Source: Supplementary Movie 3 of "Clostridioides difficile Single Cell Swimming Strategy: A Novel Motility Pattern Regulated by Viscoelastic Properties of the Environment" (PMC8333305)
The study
The authors film live C. difficile, a gut bacterium with flagella all around the cell, and track single cells with software to describe how they swim and whether the physical properties of the medium matter.

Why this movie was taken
It is part of a mucin concentration series. Strain 630 Δerm is suspended in 10% BHIS (growth medium) in PBS with bovine submaxillary gland mucin at 2.5, 5, 10, 20 or 40 mg/ml. Cells are between slide and cover slip, sealed under anaerobic conditions and normally filmed 15 min later at room temperature. 10x phase contrast, inverted grey-scale; no fluorescent marker. Single panel; excerpts appear to follow one another, probably in order of rising concentration, starting with the labelled 2.5 mg/ml clip. Recorded at 30 frames per second. The clock at top right (apparently seconds) reads 0.000 in the first frame and 10.400 in the last; it probably restarts with each excerpt. Scale bar 20 µm.

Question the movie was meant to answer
Does the mucin concentration affect how individual bacteria move, and if so, how?

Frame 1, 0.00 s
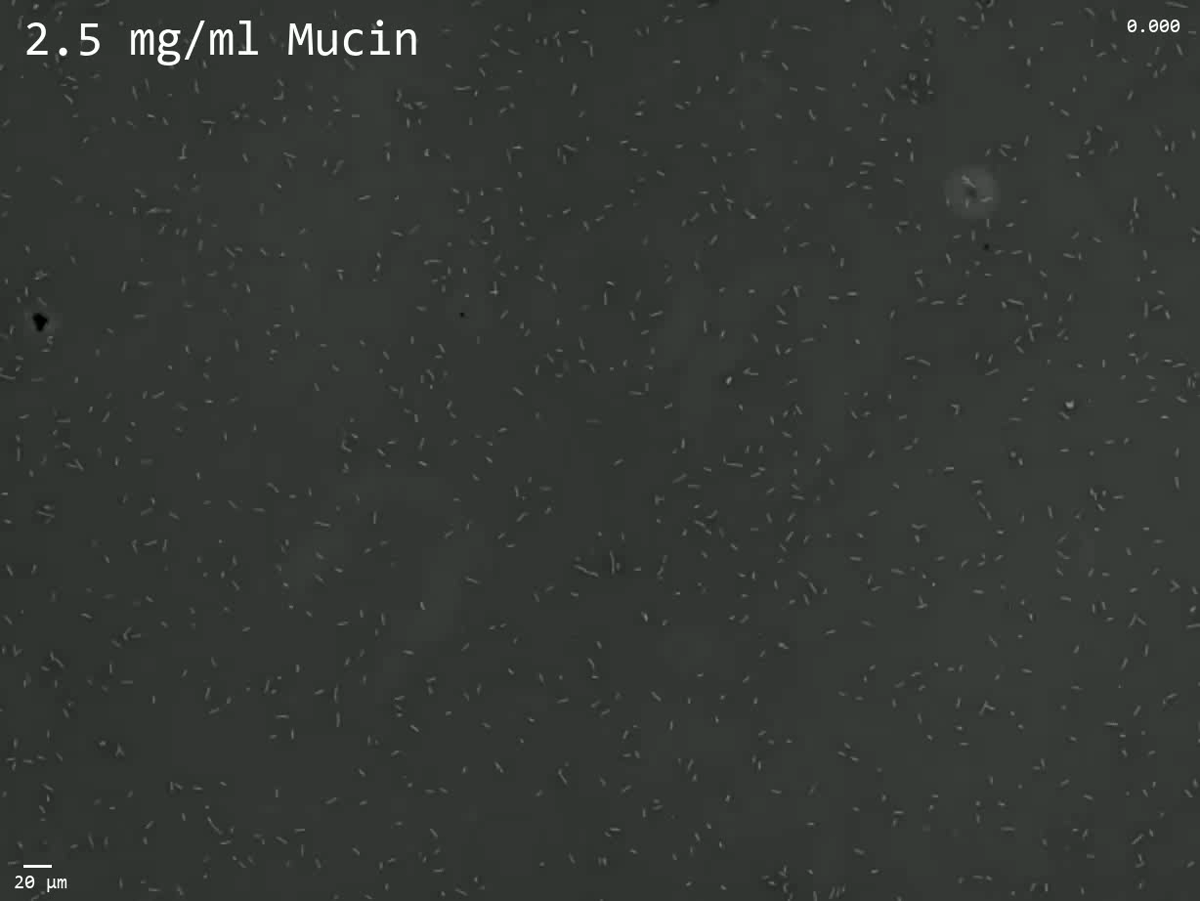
*Clostridioides difficile* cells are suspended here in dilute growth medium with 2.5 mg/ml mucin, the lowest dose in the series. Each rod carries flagella all around its body. In other peritrichous bacteria, ion-driven rotary motors turn these filaments, which gather into a bundle that pushes the cell forward, while motor reversal or bundle disruption changes its course. At this scale there is no inertia, so a cell stops almost as soon as its motors do, and its speed depends on the balance between thrust and drag.

Mucin is a long, heavily glycosylated polymer and the main gel-forming component of gut mucus. Adding more should raise viscosity and bring chains into contact, which could slow the cells, or give flagella an elastic mesh to push against. It could also stick to cells or act as a chemical cue. The series tests how swimming changes with dose.

The population is well dispersed, with hundreds of separate rods a few micrometres long pointing in all directions, so neither flow nor mucin strands visibly align them. Dot-like cells are probably tilted out of plane, and V-shaped pairs are probably unseparated daughters or chance contacts. Flagella are too thin to resolve here, and one frame cannot show which cells are swimming.

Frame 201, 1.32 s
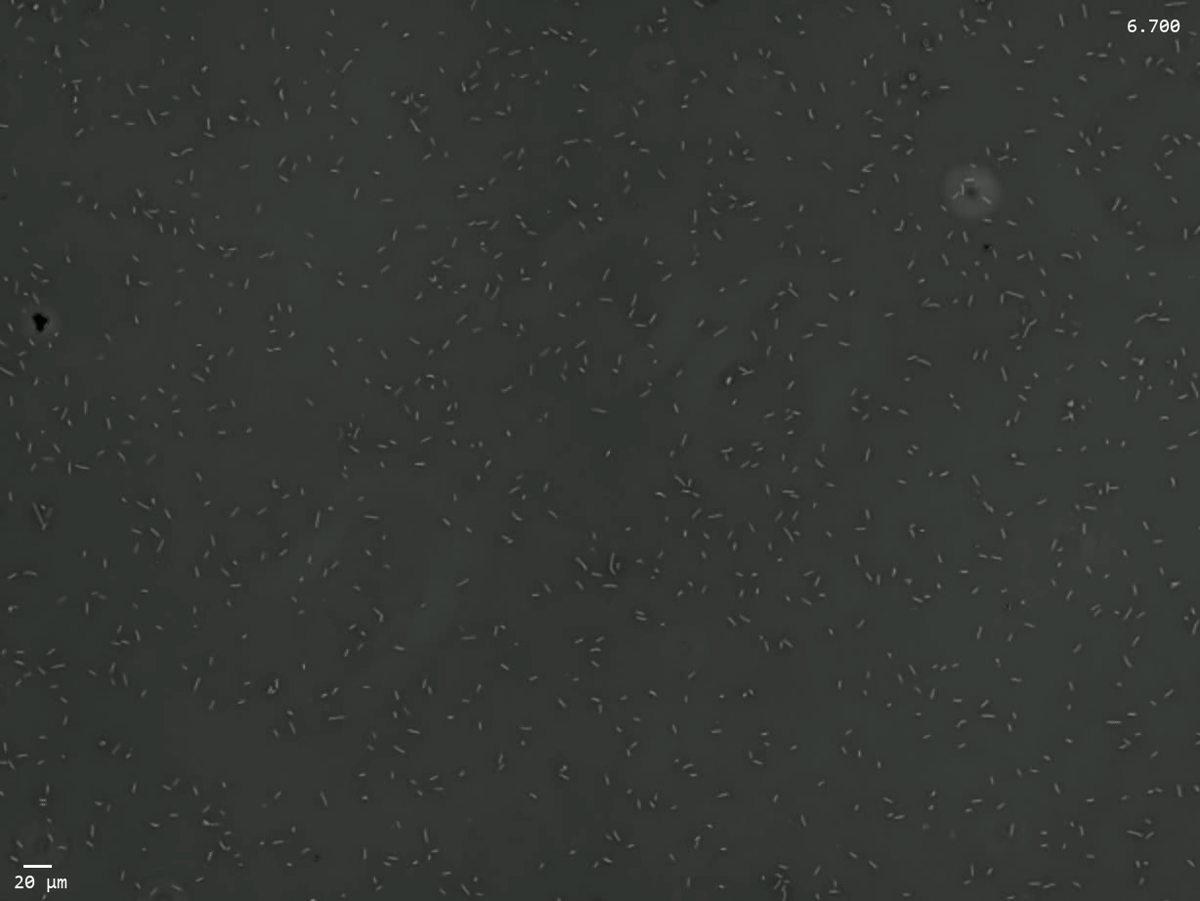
At 2.5 mg/ml mucin, nearly every *C. difficile* cell stays where it is: it rocks and turns but hardly travels. Over 6.7 s on the clock (playback is fivefold fast), rods end a median of about 3.6 µm from where they began, less than a body length, and only about 4% move more than 10 µm. Neighbours that look replaced have mostly just rotated, typically by about 16° in a second and nearly 30° in two. Passive diffusion should carry a rod this size about 2-3 µm in this time, so thermal motion can explain much of the wandering.

It probably does not explain all of it. Many rods also slip one or two micrometres along their own long axis and back within a few tenths of a second, and at that timescale they move much more along the body than across it. Flagella whose thrust reverses before the cell gets anywhere could do this, although the quickest strokes are at the limit of what can be resolved.

The rods share no direction of travel, and because they turn freely, most are not simply stuck to the glass. They neither clump nor align, so there is no sign of mucin gathering or trapping the population.

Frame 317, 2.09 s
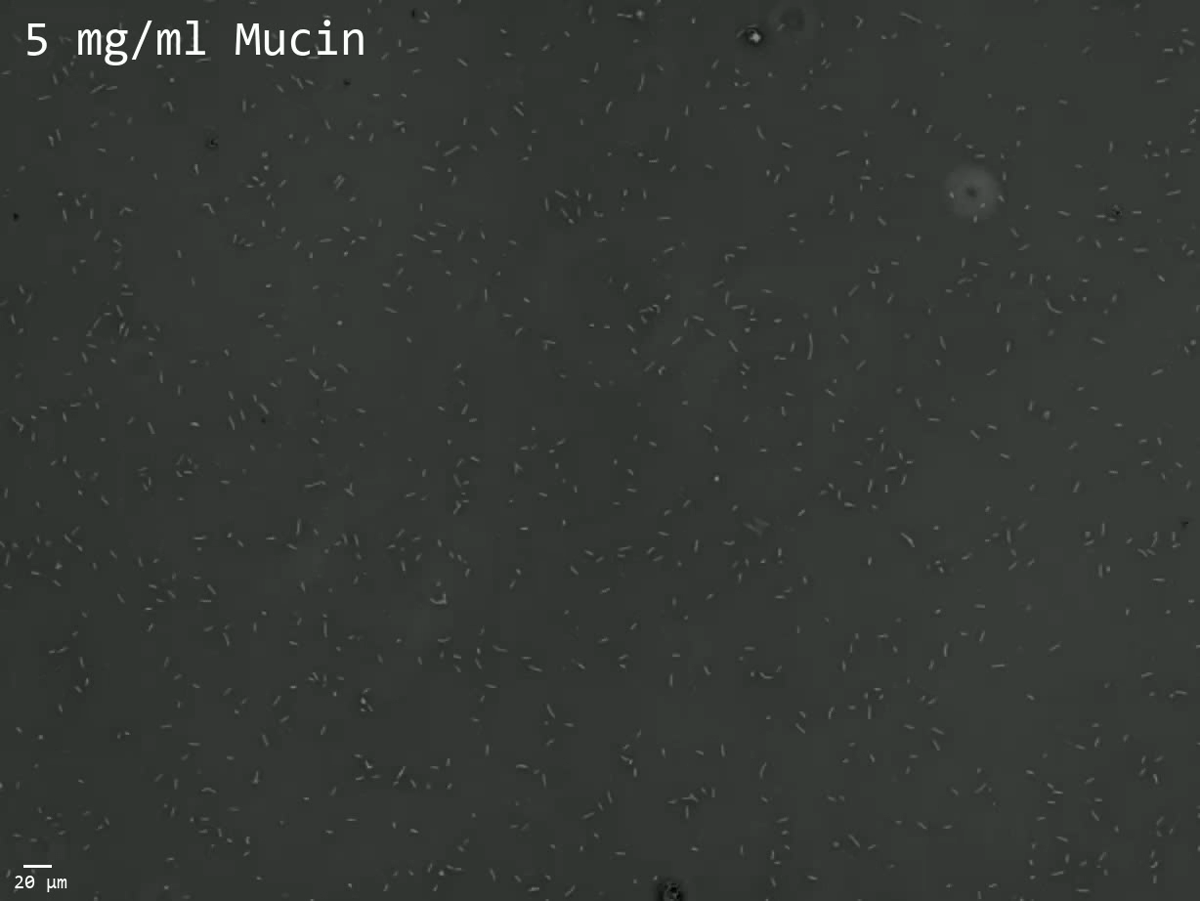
At 2.5 mg/ml, *C. difficile* cells keep jostling in place: over the last 3.2 s on the clock they end a median of only about 2.3 µm from where they were, and essentially none travels 10 µm. Individual rods can be followed throughout, turning independently while holding their neighbourhoods. One V-shaped pair keeps its place while the angle between its rods changes, so holding position does not mean being rigidly fixed. Roughly half of the rods also shuttle a micrometre or two back and forth along their own axis, as if their flagella produce thrust that cancels itself within a fraction of a second. Thermal motion accounts for much of the slower drift.

The wholesale rearrangement at the end is a switch to a separate 5 mg/ml preparation, not a response by the same cells. Here too the rods are dispersed and randomly oriented, so doubling the mucin has not visibly clumped or aligned them. Their somewhat sparser appearance may only reflect loading or field choice. One still frame cannot show whether these cells swim differently.

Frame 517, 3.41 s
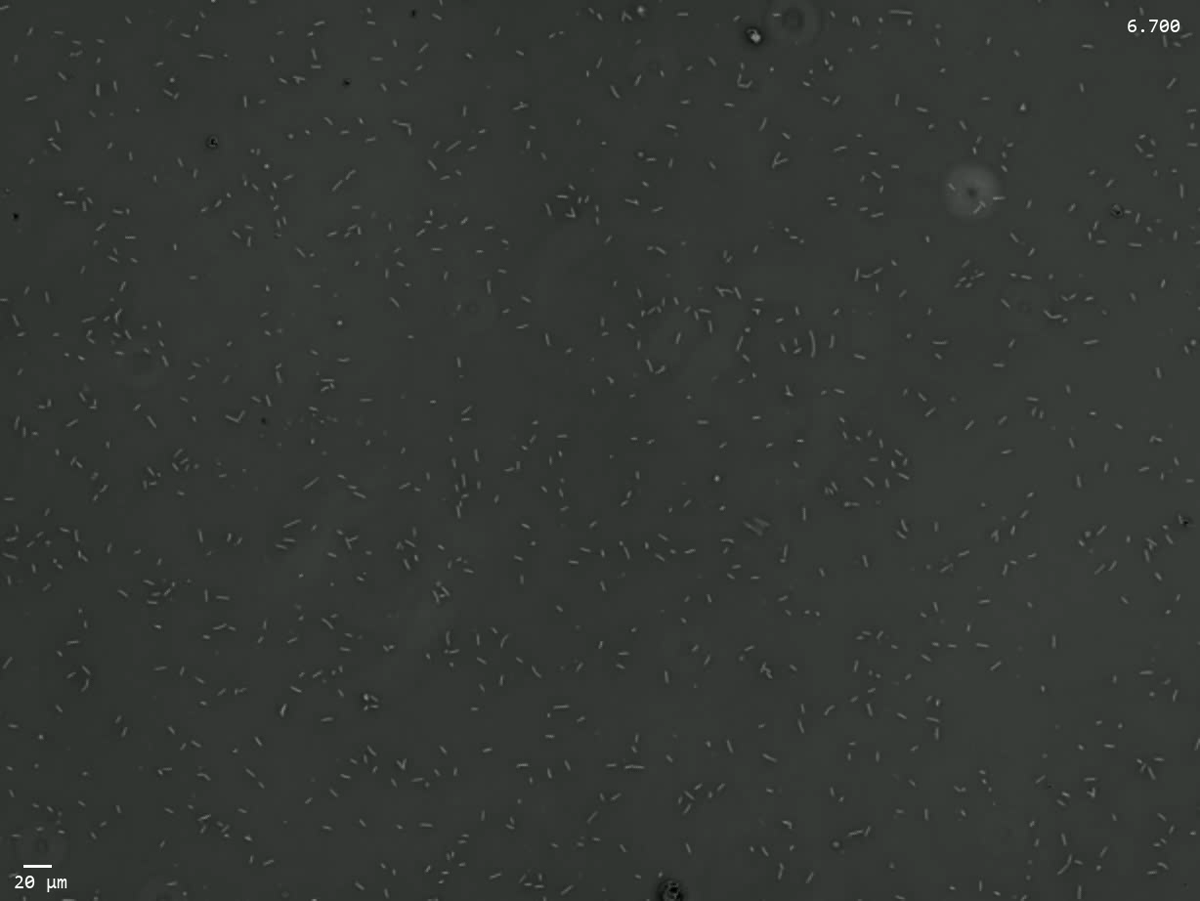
At 5 mg/ml mucin, *C. difficile* rocks back and forth on the spot. Most rods slide about 2-3 µm along their own axis, stop, and slide back, reversing roughly every 0.4 s and about 1.5 times a second overall. Thermal motion would not do this: over a few tenths of a second the displacement along the body is more than twice that across it. Flagella are therefore generating thrust, but its direction flips so often that it nearly cancels.

Net travel stays small. Over 6.7 s on the clock, rods end a median of about 4 µm from where they began, and only about 8% move more than 10 µm. A loose group of rods persists throughout while its members change angle and spacing, so these cells are neither locked in a rigid gel nor carried by strong flow.

A long, curved cell about 20 µm long keeps nearly the same place. It may be stuck to the glass, or simply move and reorient slowly, because drag rises with length.

Compared with 2.5 mg/ml, the back-and-forth strokes are longer and more widespread. The likeliest change is a longer interval between reversals, which could reflect higher load on the flagella, better bundling against the mucin chains, or a difference between preparations.

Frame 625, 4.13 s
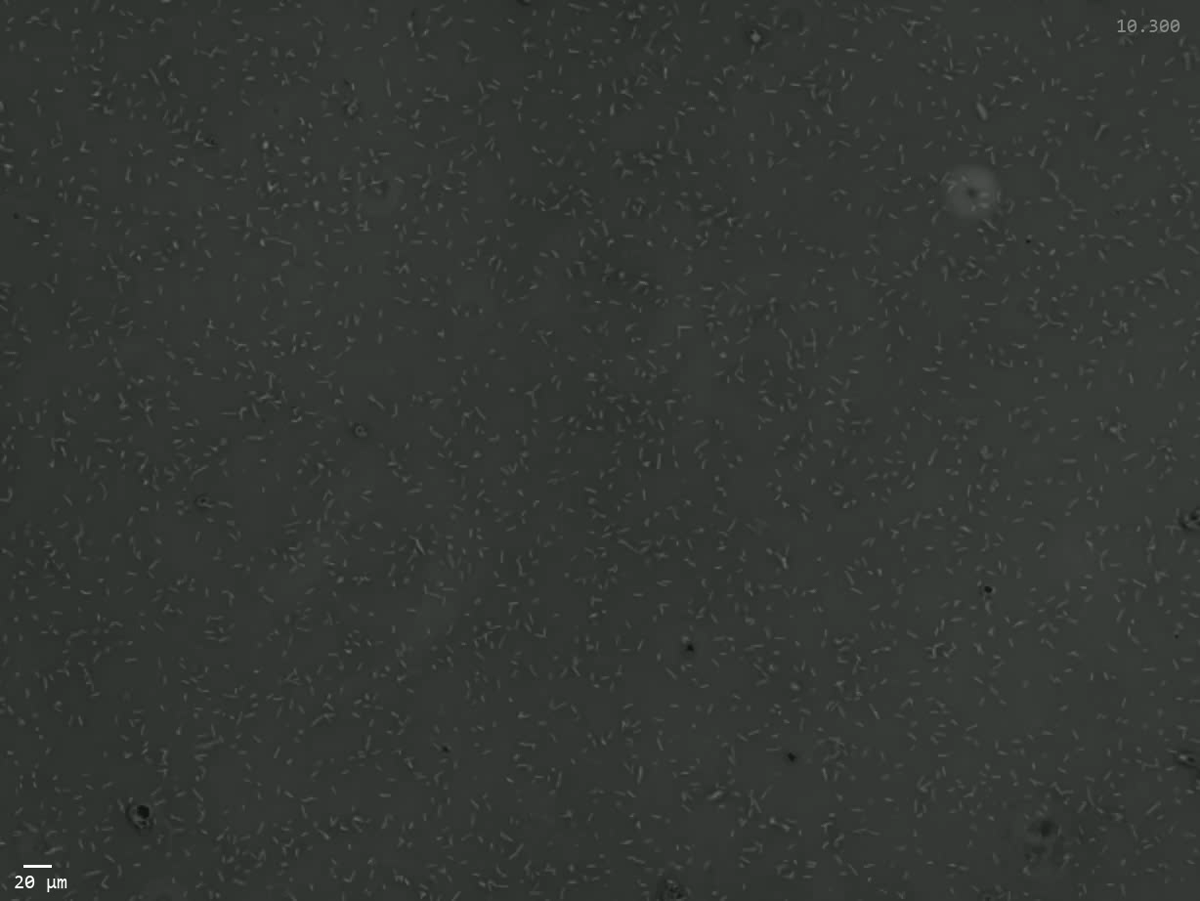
At 5 mg/ml mucin, *C. difficile* goes on shuttling without getting anywhere. Over 3.2 s on the clock most cells end within about a body length of where they were (median about 2.7 µm), yet each keeps sliding 2-3 µm along its axis and back, more than once a second. The loose ring of rods and the chain-like group beside it remain recognisable because these strokes cancel, not because the motors are idle. Mucin resistance alone would slow the strokes but would not reverse them, so frequent switching of thrust direction is the better explanation for the small net travel. Whether the motors change their direction of rotation or the flagellar bundle moves to the other end of the cell cannot be seen.

The sudden crowding is not growth or aggregation. The clip is dissolving into another preparation, probably 10 mg/ml, and faint remnants of the 5 mg/ml field still show through, so cell density cannot yet be compared. The rods still look dispersed and randomly oriented, but one blended frame says nothing about how the new population moves.

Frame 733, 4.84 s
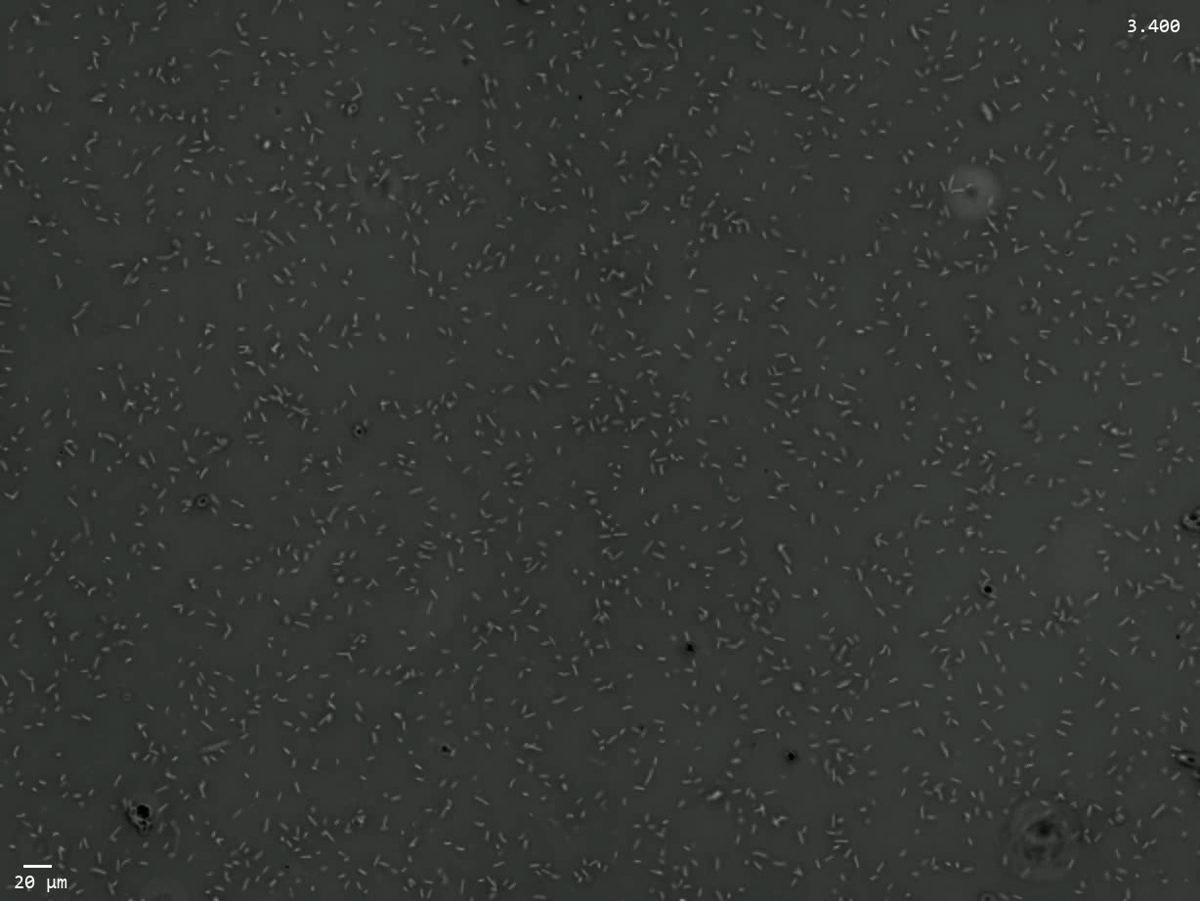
At 10 mg/ml mucin, now confirmed by the label, most *C. difficile* cells swim in short runs and then back up. A typical rod travels about 4 µm along its axis in 0.8 s, reverses, and retraces its path, so after about 1.7 s it is nearly back where it started. Displacement along the body is several times that across it, which marks these movements as flagellar propulsion. At 5 mg/ml the strokes were about 2.5 µm and 0.4 s, so the cells now keep one direction about twice as long at a broadly similar speed of about 5 µm/s.

Because each run is undone by the next, a rod ends only about 4 µm from its start over 3.4 s on the clock, and loose clusters remain recognisable while their rods rearrange. The runs share no heading, although the whole population drifts slowly, at about 0.8 µm/s, past fixed dark particles.

This mucin level has not immobilised the population. Higher load, or the elasticity of mucin chains in contact, may let a flagellar bundle hold together longer before thrust switches. Crowding or differences in preparation remain possible contributors.

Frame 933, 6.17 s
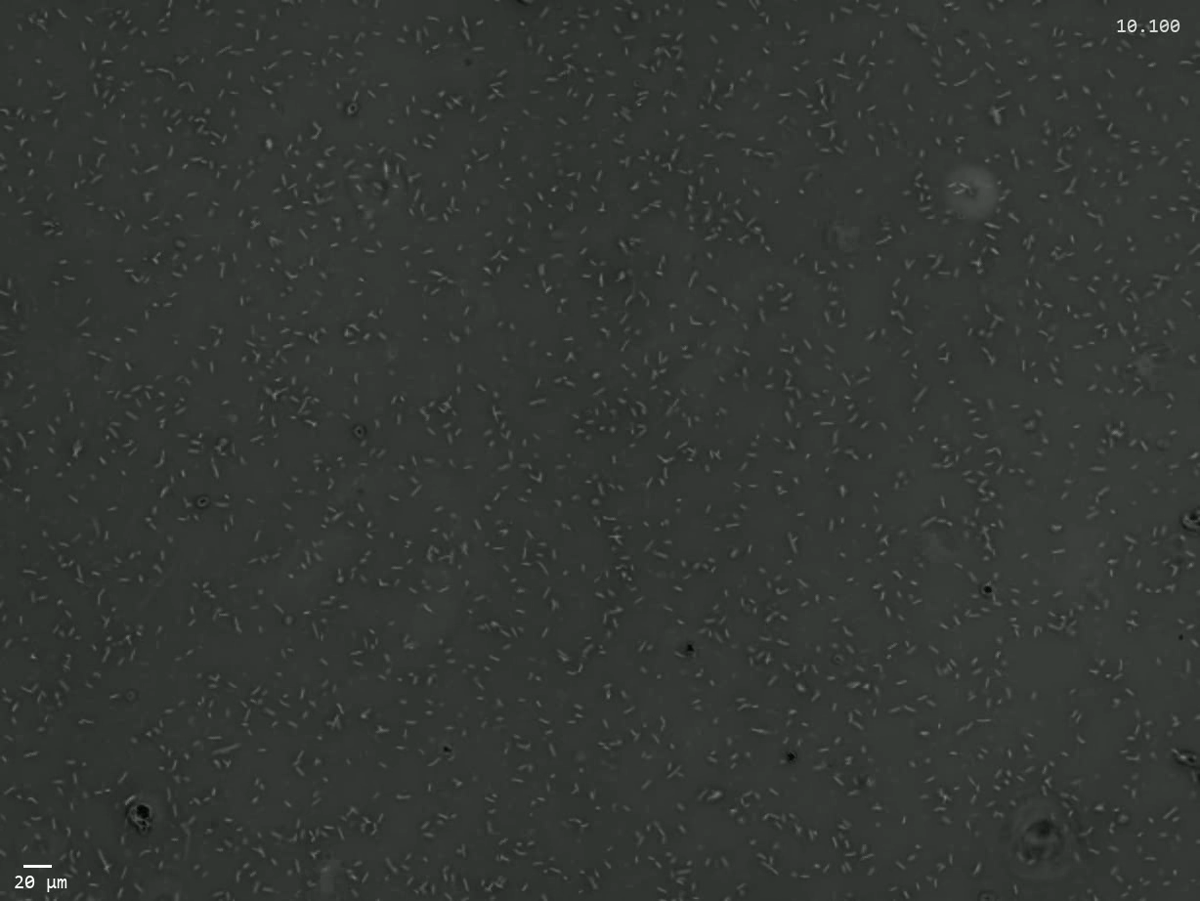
At 10 mg/ml mucin, *C. difficile* keeps running and reversing for the rest of this excerpt. About three-quarters of the rods reverse at least once every 2 s, with runs still close to 4 µm and 0.8 s, so the pattern is steady and not a brief response to mixing. A cell leaves, backs up, turns a little and leaves again, which stirs its surroundings without carrying it away. Over 6.5 s on the clock, rods ended a median of about 5 µm from where they began once the slow common drift is allowed for, and about 14% moved more than 10 µm.

This explains why the population's patchiness survives. The small cluster beside a dark particle stays recognisable while its members change angle and spacing, a loose column of rods persists above the particle, and a nearby sparse zone tens of micrometres wide never fills in. Sustained straight swimming even at the cells' own 5 µm/s would have carried them about 30 µm and blurred such patches. Reversal, not weak thrust or confinement by the mesh, is therefore what mainly limits their spread here.

The slight fading at the end is probably a dissolve to the next preparation, not cells leaving focus.

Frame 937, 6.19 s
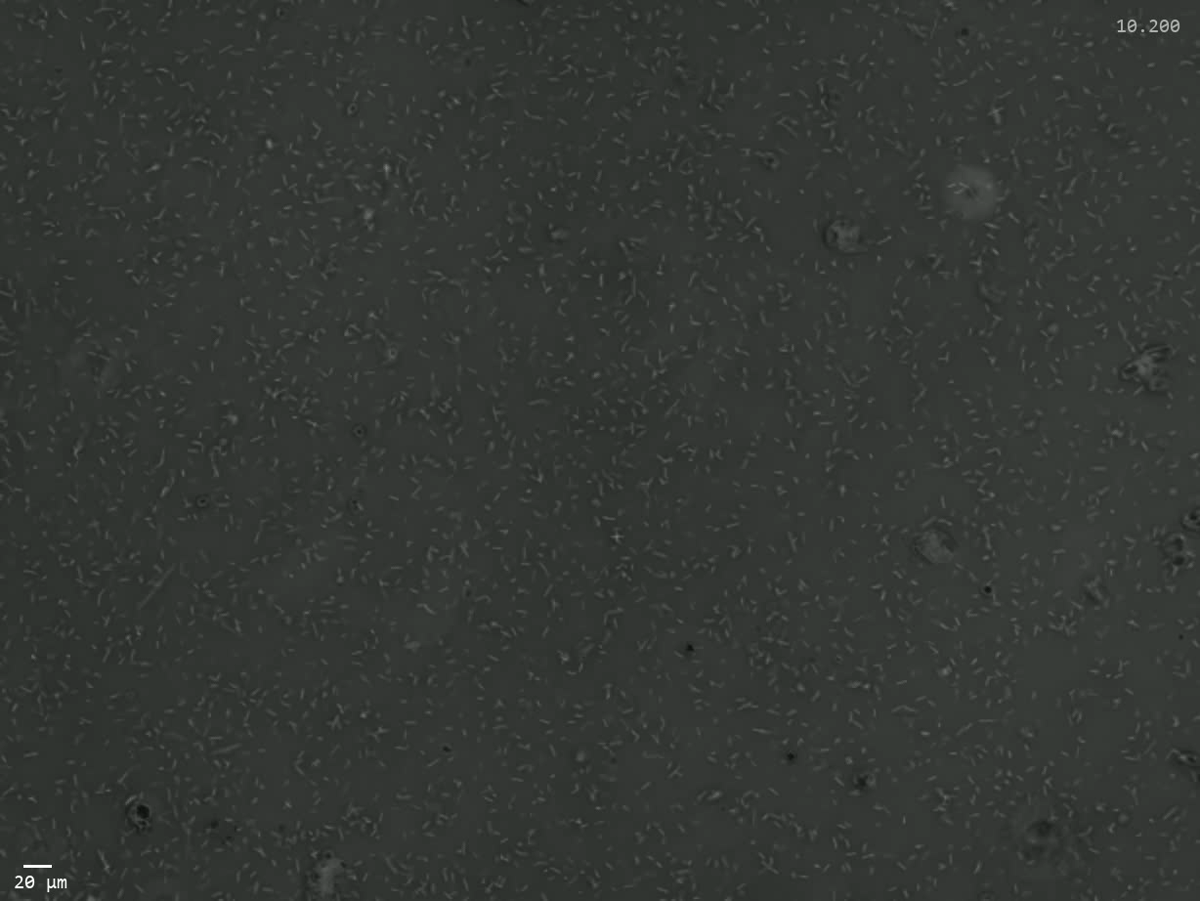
No biological change happens here. The 10 mg/ml *C. difficile* population is being blended with another preparation, probably 20 mg/ml, so the apparent rise in cell number is two populations overlaid and not growth or recruitment.

The 10 mg/ml cells that still show through remain informative. Over this 0.1 s on the clock, the upright rod above the dark particle, a V-shaped pair farther above it and the nearby cluster keep nearly the same places and angles. Cells running at about 5 µm/s would advance only about 0.5 µm, so this stability does not mean their motors are idle.

The rounded, blurred bodies strengthening among the cells belong to the incoming preparation. They could be undissolved mucin or debris, so they are not evidence of bacteria clumping. How cells move in that medium cannot be judged yet.

